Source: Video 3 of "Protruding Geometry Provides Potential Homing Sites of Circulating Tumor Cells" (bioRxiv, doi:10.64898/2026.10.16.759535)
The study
The authors perfuse suspended cells through a branched PDMS-on-glass microfluidic chip (channels 100 µm deep, no endothelial lining) that imitates a vascular network, and film how the cells behave at different channel shapes.

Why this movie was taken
It belongs to the molecular part of the study, filmed at the sharp-corner region of the chip. Two panels side by side, both bright-field, so no fluorescent marker is shown. Left (label DSG2-RNAI): cells with shRNA against desmoglein-2, a cell–cell adhesion molecule. Right (label ITGB3-RNAI): cells with shRNA against integrin β3, linked to cell–substrate adhesion. By the methods these are 293T human embryonic kidney cells, called "tumor-like". There is no wild-type panel. Both were perfused under the same flow (methods: constant 20 µL/min, 2 × 10⁶ cells/mL in serum-free DMEM). Recorded by smartphone on an inverted microscope at 30 fps, shown in real time; many frames in this file are duplicates. No clock or scale bar; flow direction is not stated. The channel outlines differ between panels; whether magnification matches is unsure.

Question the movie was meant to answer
How do cells with each knockdown behave at the corner under flow?

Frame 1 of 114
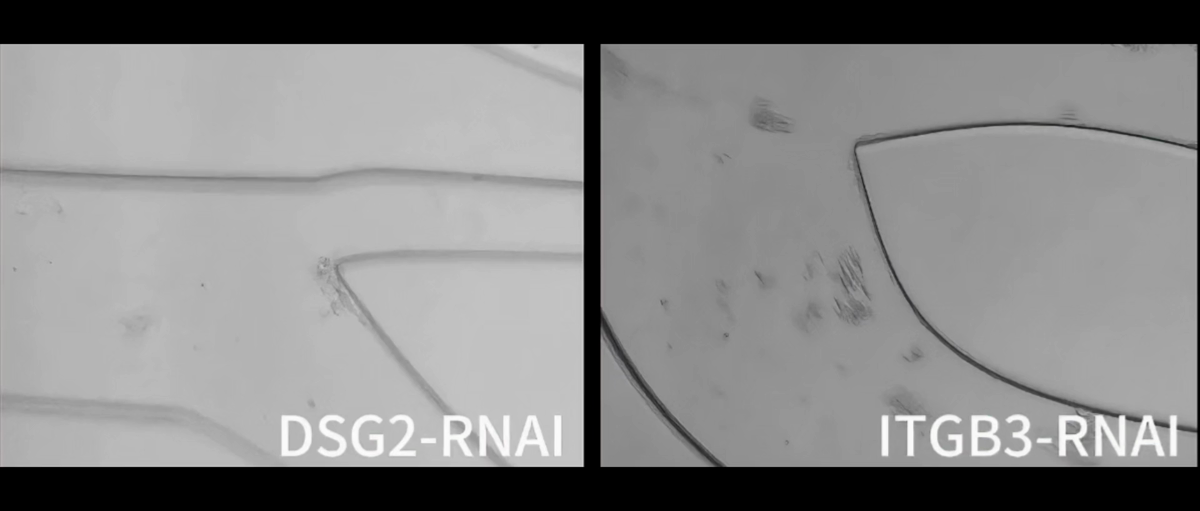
Suspended 293T cells are being carried through a branched, endothelium-free channel, where a wedge of wall splits the lumen and presents a sharp corner to the cells. If flow runs from the wide channel into the branches (direction is not stated), fluid slows to near-stagnation at the tip while shear rises just beside it, so a cell that touches there either grips or is swept off.

Two kinds of adhesion could matter. Desmoglein-2, a calcium-dependent desmosomal cadherin, joins cell to cell. Integrin β3, usually paired with αv outside platelets, binds matrix proteins such as vitronectin. Here its ligand is uncertain, because the medium is serum-free and the wall is bare PDMS and glass. Each knockdown is meant to weaken one of these links, but the movie does not show how far. HEK293 cells have been reported to carry αv but no β3 [PMC7391722], so the second knockdown may have had little to remove. Without a wild-type panel only the two can be compared.

In the DSG2 knockdown, a small group of cells or cell material already sits at the tip and along the adjoining wall, so reduced desmoglein-2 has probably not abolished retention there. In the ITGB3 knockdown, the tip is nearly bare, while grouped cells lie in the open lumen, smeared into streaks that suggest rapid transport. These are probably loose aggregates, consistent with retained cell–cell adhesion. One frame cannot show whether the lodged material is firmly attached.

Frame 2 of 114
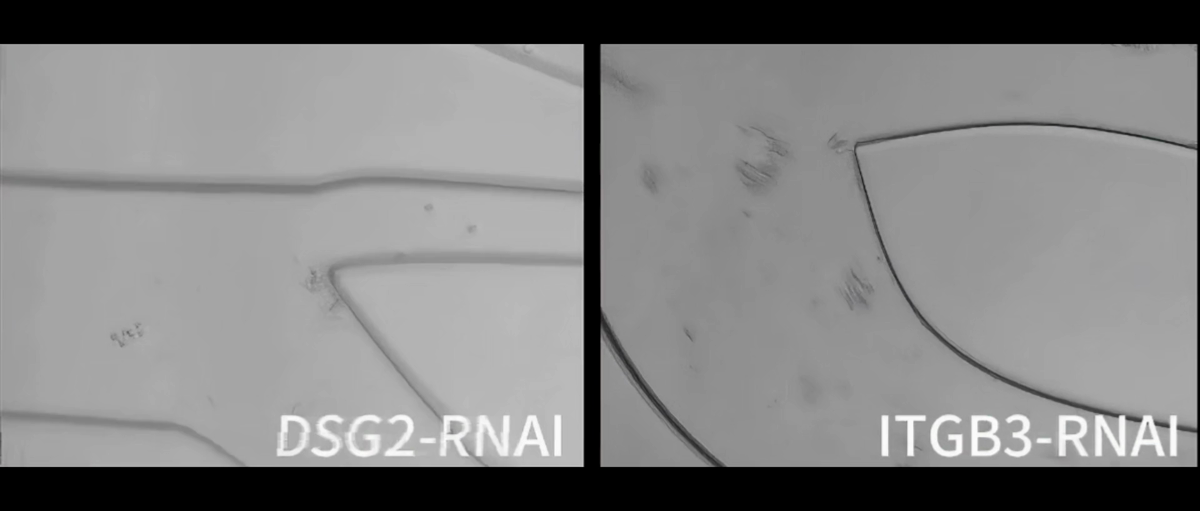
In the DSG2 knockdown, cells stay lodged at the wedge tip while others pass: the tip group persists as single cells appear in the branch beside it and specks in the wide channel vanish. Retention therefore outlasts the passage of free cells, although flow is probably weakest there, so this need not mean strong adhesion.

A loose row of cells in the wide channel moves only as far as the walls do, as the whole view shifts slightly. It is probably the blurred group seen earlier, now in focus and perhaps resting on the floor or ceiling. If these cells are joined, residual desmoglein-2 or another cadherin may hold them; 293T cells are known to express N-cadherin, and DMEM supplies calcium.

In the ITGB3 knockdown, a small group now touches or lies just off the formerly bare tip, while streaked groups occupy new positions in the lumen. Reduced integrin β3 does not keep cells from reaching the corner, but whether this group is captured or merely passing is unresolved.

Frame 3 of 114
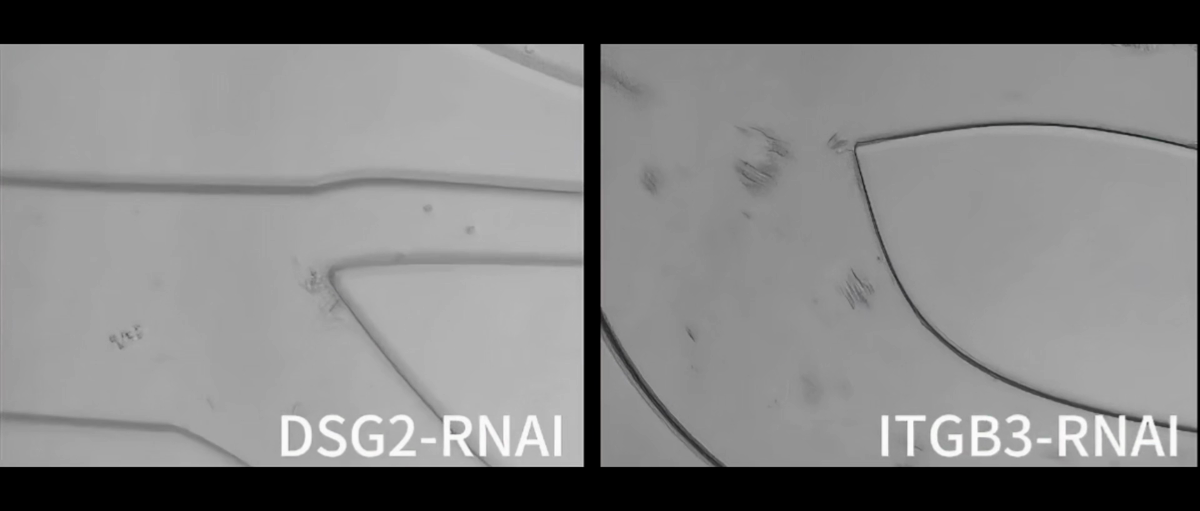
The cells in both knockdowns show no real change here. In the DSG2 knockdown the two branch cells, the loose row in the wide channel and the tip group all move only with a slight drift of the view, and in the ITGB3 knockdown every streaked group and the small group at the tip stay exactly as they were. This is therefore almost certainly the previous exposure shown again.

At 20 µL/min, if the channel is a few hundred micrometres wide, mean flow would be several millimetres per second, so suspended cells should move many diameters between true exposures. Their stillness here says nothing about adhesion in either direction.

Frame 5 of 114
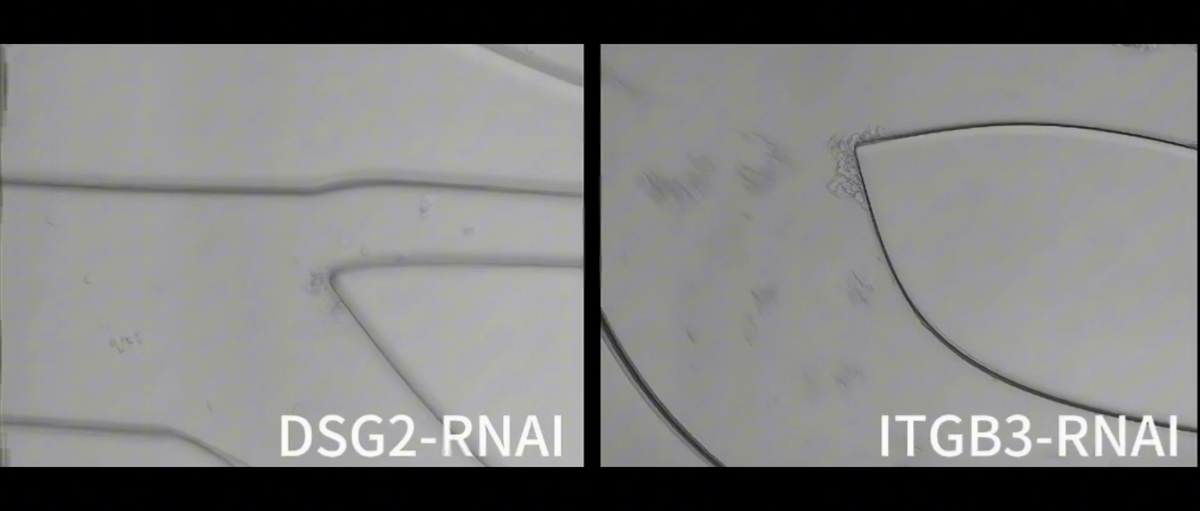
In the ITGB3 knockdown, a compact aggregate now covers the wedge tip and both adjoining walls, where only a small streaked group was seen before. Its rounded cell outlines are sharp while cells in the lumen are smeared, so the aggregate is nearly still as others move. Reduced integrin β3 therefore does not prevent at least brief lodging. Many cells appearing together within one or two frames fits a preformed clump arriving whole better than one-by-one capture, although a gap in the recording could also explain it. Intact desmoglein-2 or other cadherins may hold the clump together, while slow flow at the tip and nonspecific contact keep it there.

The streaks lie along the likely flow paths around the wedge, supporting transport. Older groups fade in place as new ones appear, so two exposures are blended here, and a lumen group that seems to stay put need not be held.

In the DSG2 knockdown, the tip group remains small, with no comparable build-up.

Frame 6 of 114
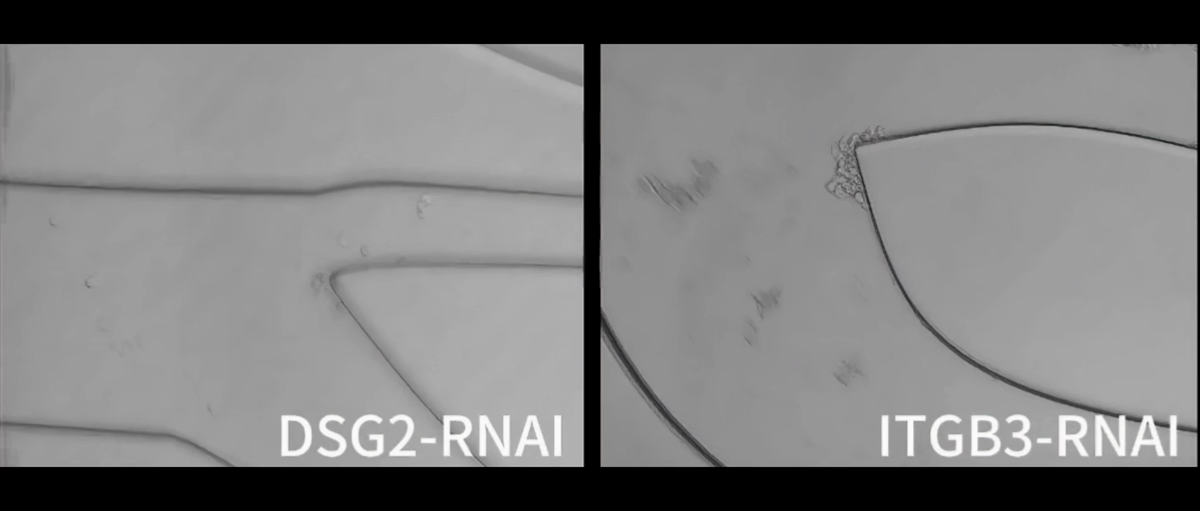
In the DSG2 knockdown, free cells and small groups move through the junction while the tip group stays lodged. The loose row in the wide channel has almost faded out. One single cell in the branch has disappeared, while a small group farther from the corner and single cells near the wedge are now distinct. This turnover shows that the row and the branch cells were probably carried along by the flow and were not stuck to the floor or ceiling. The branch group suggests that reduced desmoglein-2 still permits small clusters, probably through residual protein or other cadherins, though neighbouring cells need not be joined.

In the ITGB3 knockdown, the aggregate keeps its outline around the tip while some lumen streaks fade and others sharpen. Because frame 5 probably already contained this same exposure, its unchanged shape adds little evidence of firm attachment. The contrast remains a large clump against a small tip group, but clump arrival, channel geometry and knockdown effects cannot yet be separated.

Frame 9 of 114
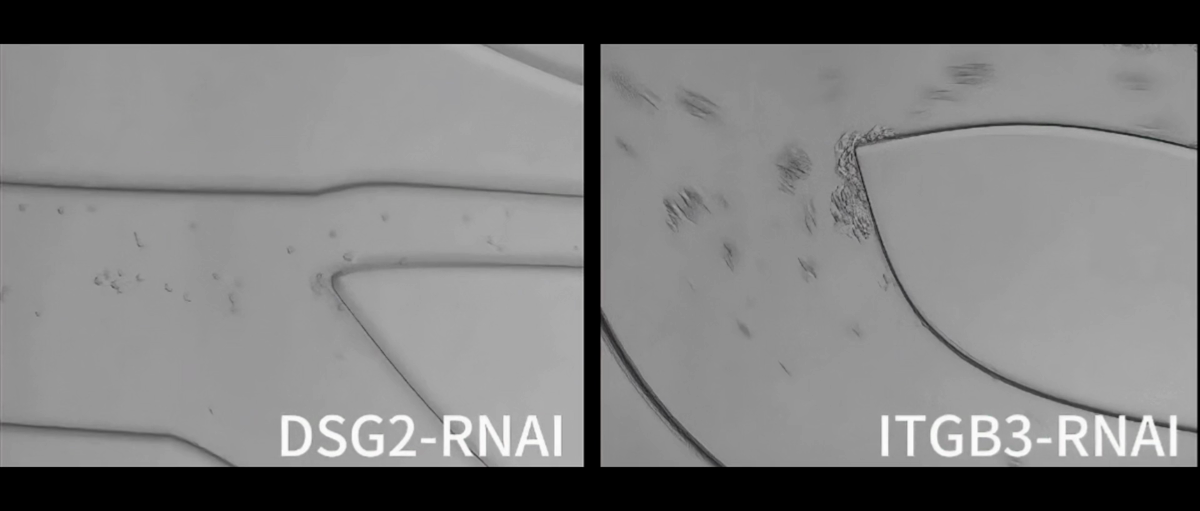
In the ITGB3 knockdown, the lodged aggregate is adding material: a second dense mass now lies against the wedge wall just below the original clump. Its addition within a few frames again favors capture of preformed clumps over proliferation or one-by-one recruitment. The older part keeps its place through this clearly new exposure, better evidence of retention than I had at frame 6. Blurred outlines in the new mass suggest it is still moving or settling, so it may yet detach. Lumen groups travel as multicell clumps, their smears fanning around the wedge along diverging flow paths. Cell–cell adhesion, possibly including intact desmoglein-2, could let one wall contact hold many cells.

In the DSG2 knockdown, a wave of mostly separate cells fills the junction and branch, with only loose groups, yet the tip group hardly changes. Supply alone therefore does not guarantee build-up. Weaker cohesion would fit, but corner shape, cell dissociation before loading and magnification remain alternatives.

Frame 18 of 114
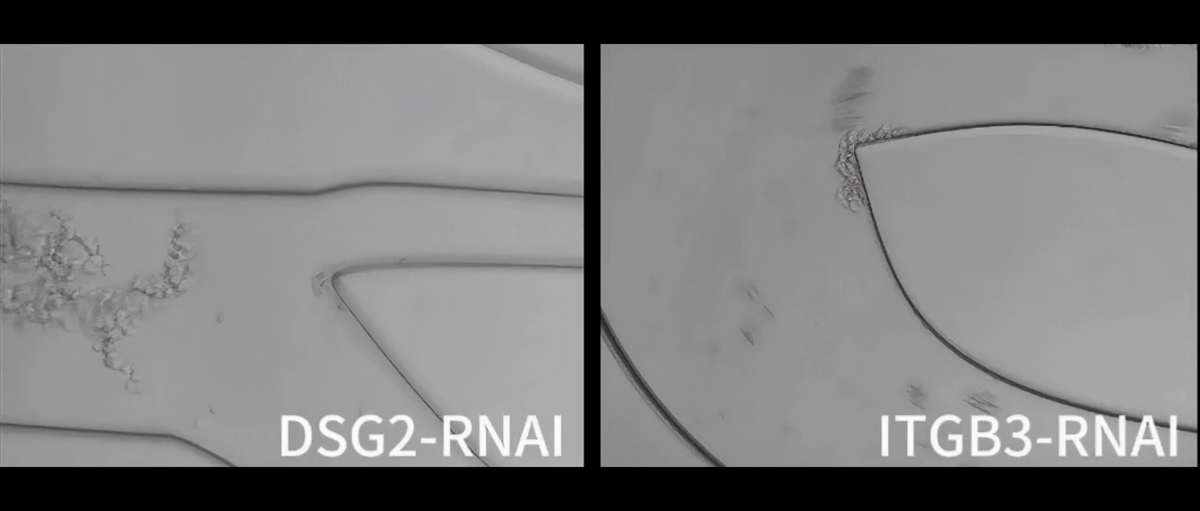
In the DSG2 knockdown, a large multicellular aggregate has entered the wide channel, after the wave of single cells thinned to almost none. It appears abruptly, so it must have formed upstream. Branching chains of rounded cells joined around open gaps show that reduced desmoglein-2 still permits extensive clumping, so weaker cohesion, my frame 9 suggestion, no longer explains the small tip group well. N-cadherin is the leading candidate: a 293T-derived line aggregates strongly in calcium and fails to aggregate once N-cadherin is deleted [PMC5936767]. Residual desmoglein-2 or sticky DNA from dead cells could also contribute; the loose architecture may reflect poor compaction, but that is a guess. The aggregate has not reached the corner, where the small group persists.

In the ITGB3 knockdown, a thin layer on the upper wall keeps the same cells through each new exposure, after slipping slightly away from the tip. The cells facing the lumen do not: the lower mass was lost, briefly replaced and lost again, and the cell pattern around the tip changed with it. My frame 9 reading of added material therefore described a temporary hold, with the retained part being the upper-wall cells. Weak substrate grip would fit the exchange, but shear on protruding cells could do the same.

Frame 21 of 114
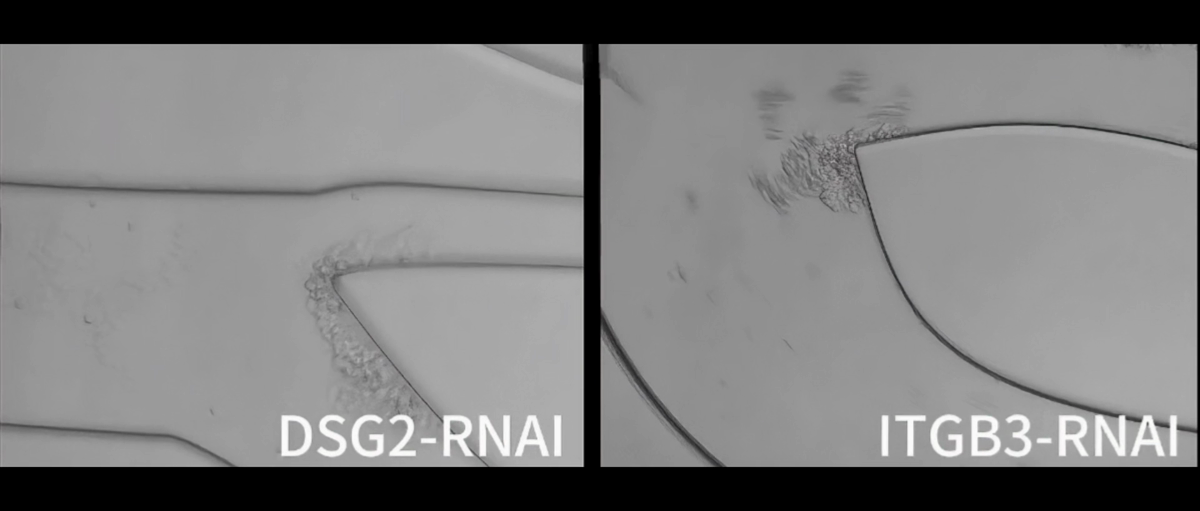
In the DSG2 knockdown, the large aggregate has probably been carried onto the wedge. It vanishes from the wide channel as a mass of similar bulk appears around the tip and along the lower wall, which supports flow from the wide channel into the branches. The mass lies across the flow divide, so drag into both branches could press it on the tip like a saddle, with cell–cell links holding it together and little wall adhesion needed. Rounded cells are distinct at the tip, but blurred along the upper wall and at the lower end, so parts may still be sliding past. Whether the mass is retained remains open.

My frame 5 contrast, little build-up in this knockdown, therefore probably reflected that no large clump had yet arrived.

In the ITGB3 knockdown, the retained core gains a broad mass on its upstream side. Its smeared outer cells are probably still moving, so this may be another temporary hold. Both knockdowns can now load the corner with preformed clumps.

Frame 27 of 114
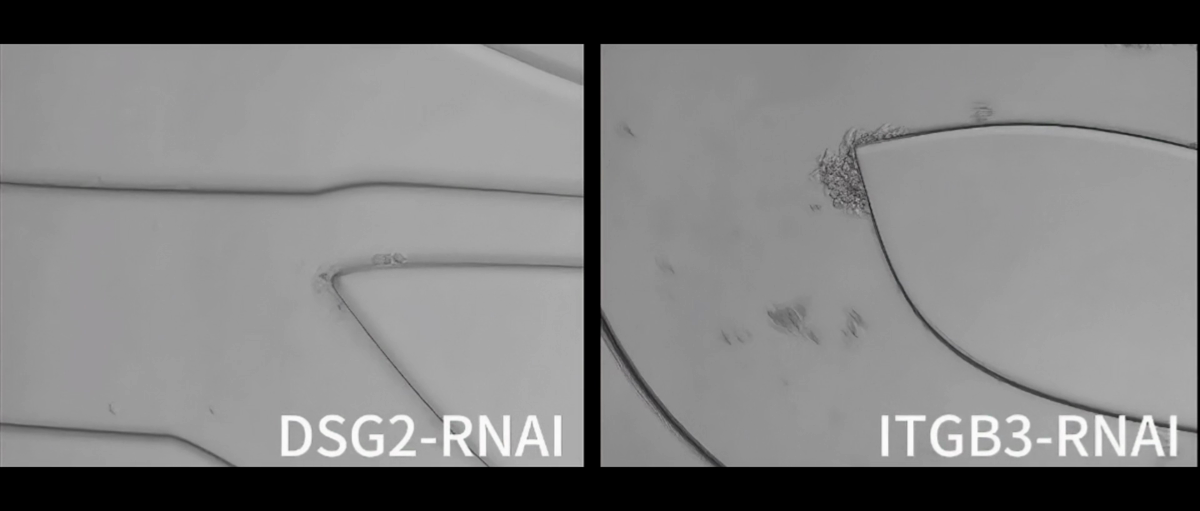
In the DSG2 knockdown, the corner fails to keep the large aggregate. Its part over the upper wall thins first, while rounded cells still cover the tip and lower wall; then nearly everything goes, leaving a small tip remnant and about three cells beside the upper wall. Once the upper limb was lost, unbalanced drag into the lower branch probably pulled the rest away, so the saddle I proposed at frame 21 gave only a fleeting hold. The upper-wall cells are new, so the aggregate probably broke partly between cells, which reopens weaker cohesion, set aside at frame 18. The tip remnant is weaker evidence: it is arranged differently from the group there before, so it could be cells left by the aggregate or the old group reshaped by it. Poor wall grip would also release a clump, and contacts this brief give integrins little time to strengthen, even if ligand is present.

In the ITGB3 knockdown, the smeared outer mass is shed, confirming another temporary hold. The upper-wall cells stay the same, while the dense part on the tip is rearranged or partly exchanged. Cohesion could help this mass resist, but differing corner geometry remains an alternative.

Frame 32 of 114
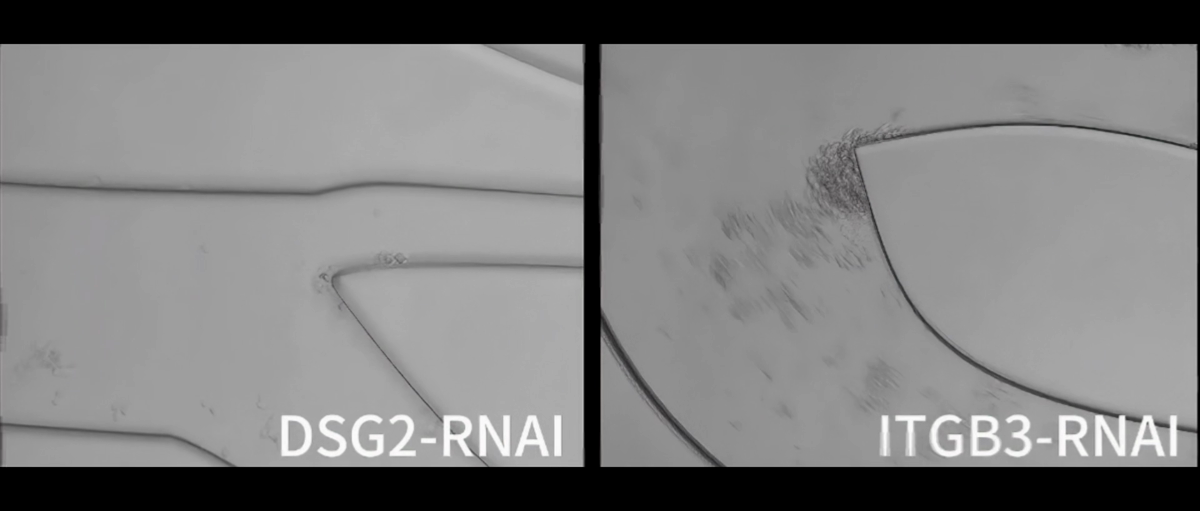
In the ITGB3 knockdown, a fresh wave of multicell clumps streams past the corner without visibly dislodging the core. The upper-wall cells keep their places, while the cells of the core that face the lumen shift by about half a cell diameter down the lower wall. The core therefore holds but is probably being dragged slowly, and this movement away from the tip supports flow from the wide channel into the branches here too. Two exposures are blended in this frame, so the doubled clumps and the soft upstream fringe of the core cannot show whether any newcomer joins.

In the DSG2 knockdown, the tip remnant and the few cells beside the upper wall persist while new cells and a faint clump enter along the lower side. The upper-wall cells stay in place outside the slowest flow, making real wall or floor contact likely. Intact integrin β3 could contribute, but nonspecific sticking would look the same. Small survivors again fit retention of a few anchored cells after the bulk was shed.

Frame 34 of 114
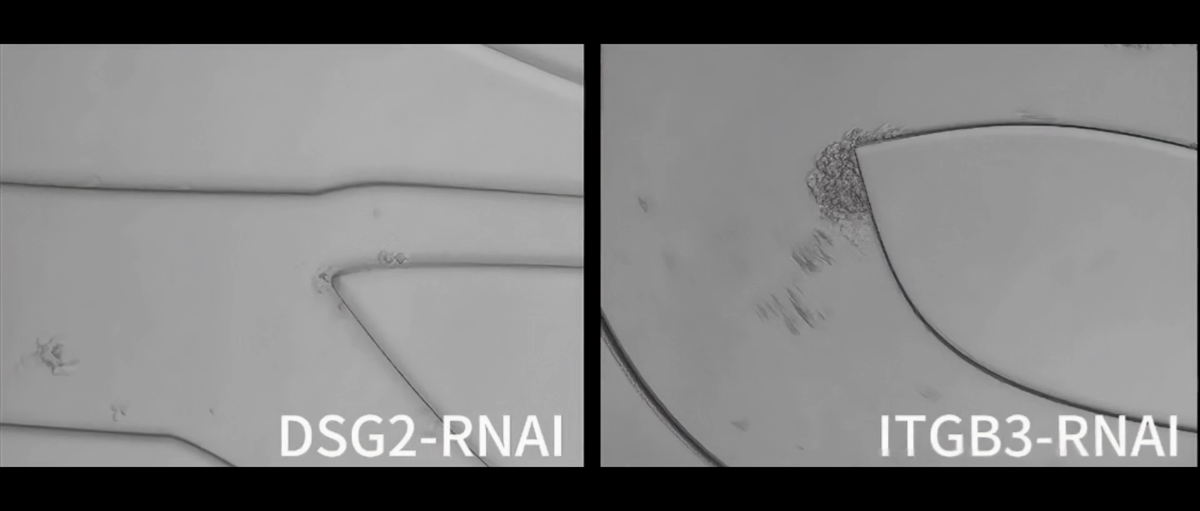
In the ITGB3 knockdown, most of the passing wave has left the corner without taking the core with it. Individual rounded cells are sharp in the core and its upstream edge is compact. Its lumen-facing cells have crept slightly farther toward the lower branch, while those on the upper wall have not moved, so the core holds as a cohesive mass that is probably deforming under drag. Only two streaked clumps remain distinct nearby, angled toward the lower branch, so clumps can pass close to retained cells without joining them. A pale patch under the core stays against the wall, perhaps a thin or out-of-focus layer of cells.

In the DSG2 knockdown, a small, ragged cluster is now distinct in the wide channel, again showing that cells can travel together despite reduced desmoglein-2. It sharpens in place, which fits frame blending and need not mean it has stopped. The tip remnant and upper-wall cells stay put, so the few survivors remain lodged while the free-cell supply thins.

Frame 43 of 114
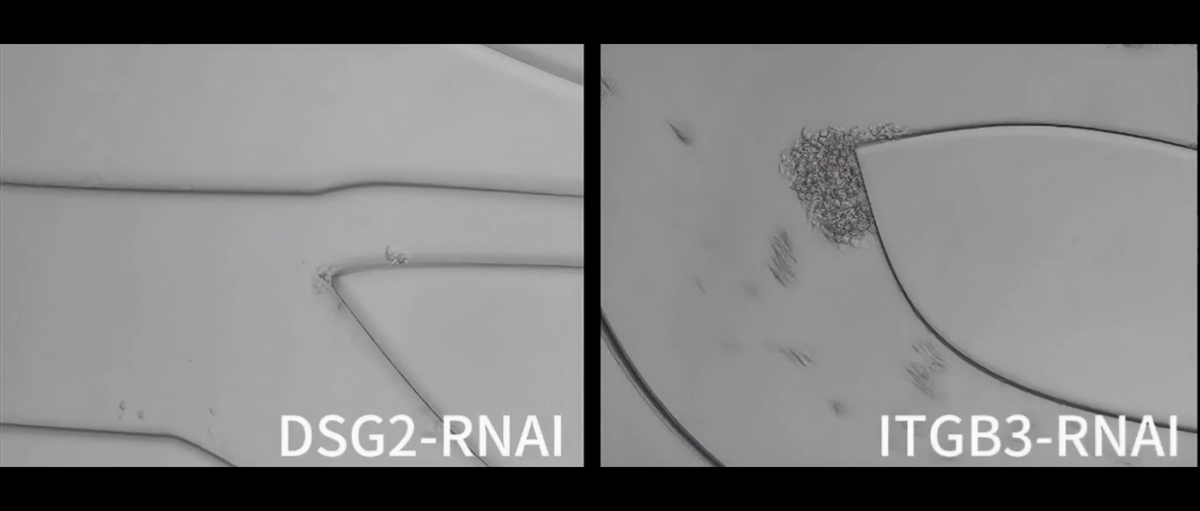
In the ITGB3 knockdown, the retained aggregate is both growing and slipping. Over successive exposures it thickens upstream and reaches farther down the lower wedge wall, over the former pale patch. Its lumen-facing cells move step by step in that direction, by roughly two cell diameters in all, and the upper-wall cells shift about one diameter away from the tip. Part of the lengthening is therefore the mass being dragged along the walls while its cells stay joined. The extra thickness needs added cells, probably from passing clumps, although no single joining event is resolved. Cells already lodged offer a cell-covered landing site, where intact desmoglein-2 or other cadherins could add to simple trapping in slow flow. Other clumps still stream past, so capture is selective.

In the DSG2 knockdown, a broad, loosely joined aggregate crosses the lower side of the wide channel and is gone without enlarging the tip remnant. Its path probably missed the corner, making this a weak test of capture. The cells beside the upper wall change arrangement but stay there, perhaps pivoting on a small contact.

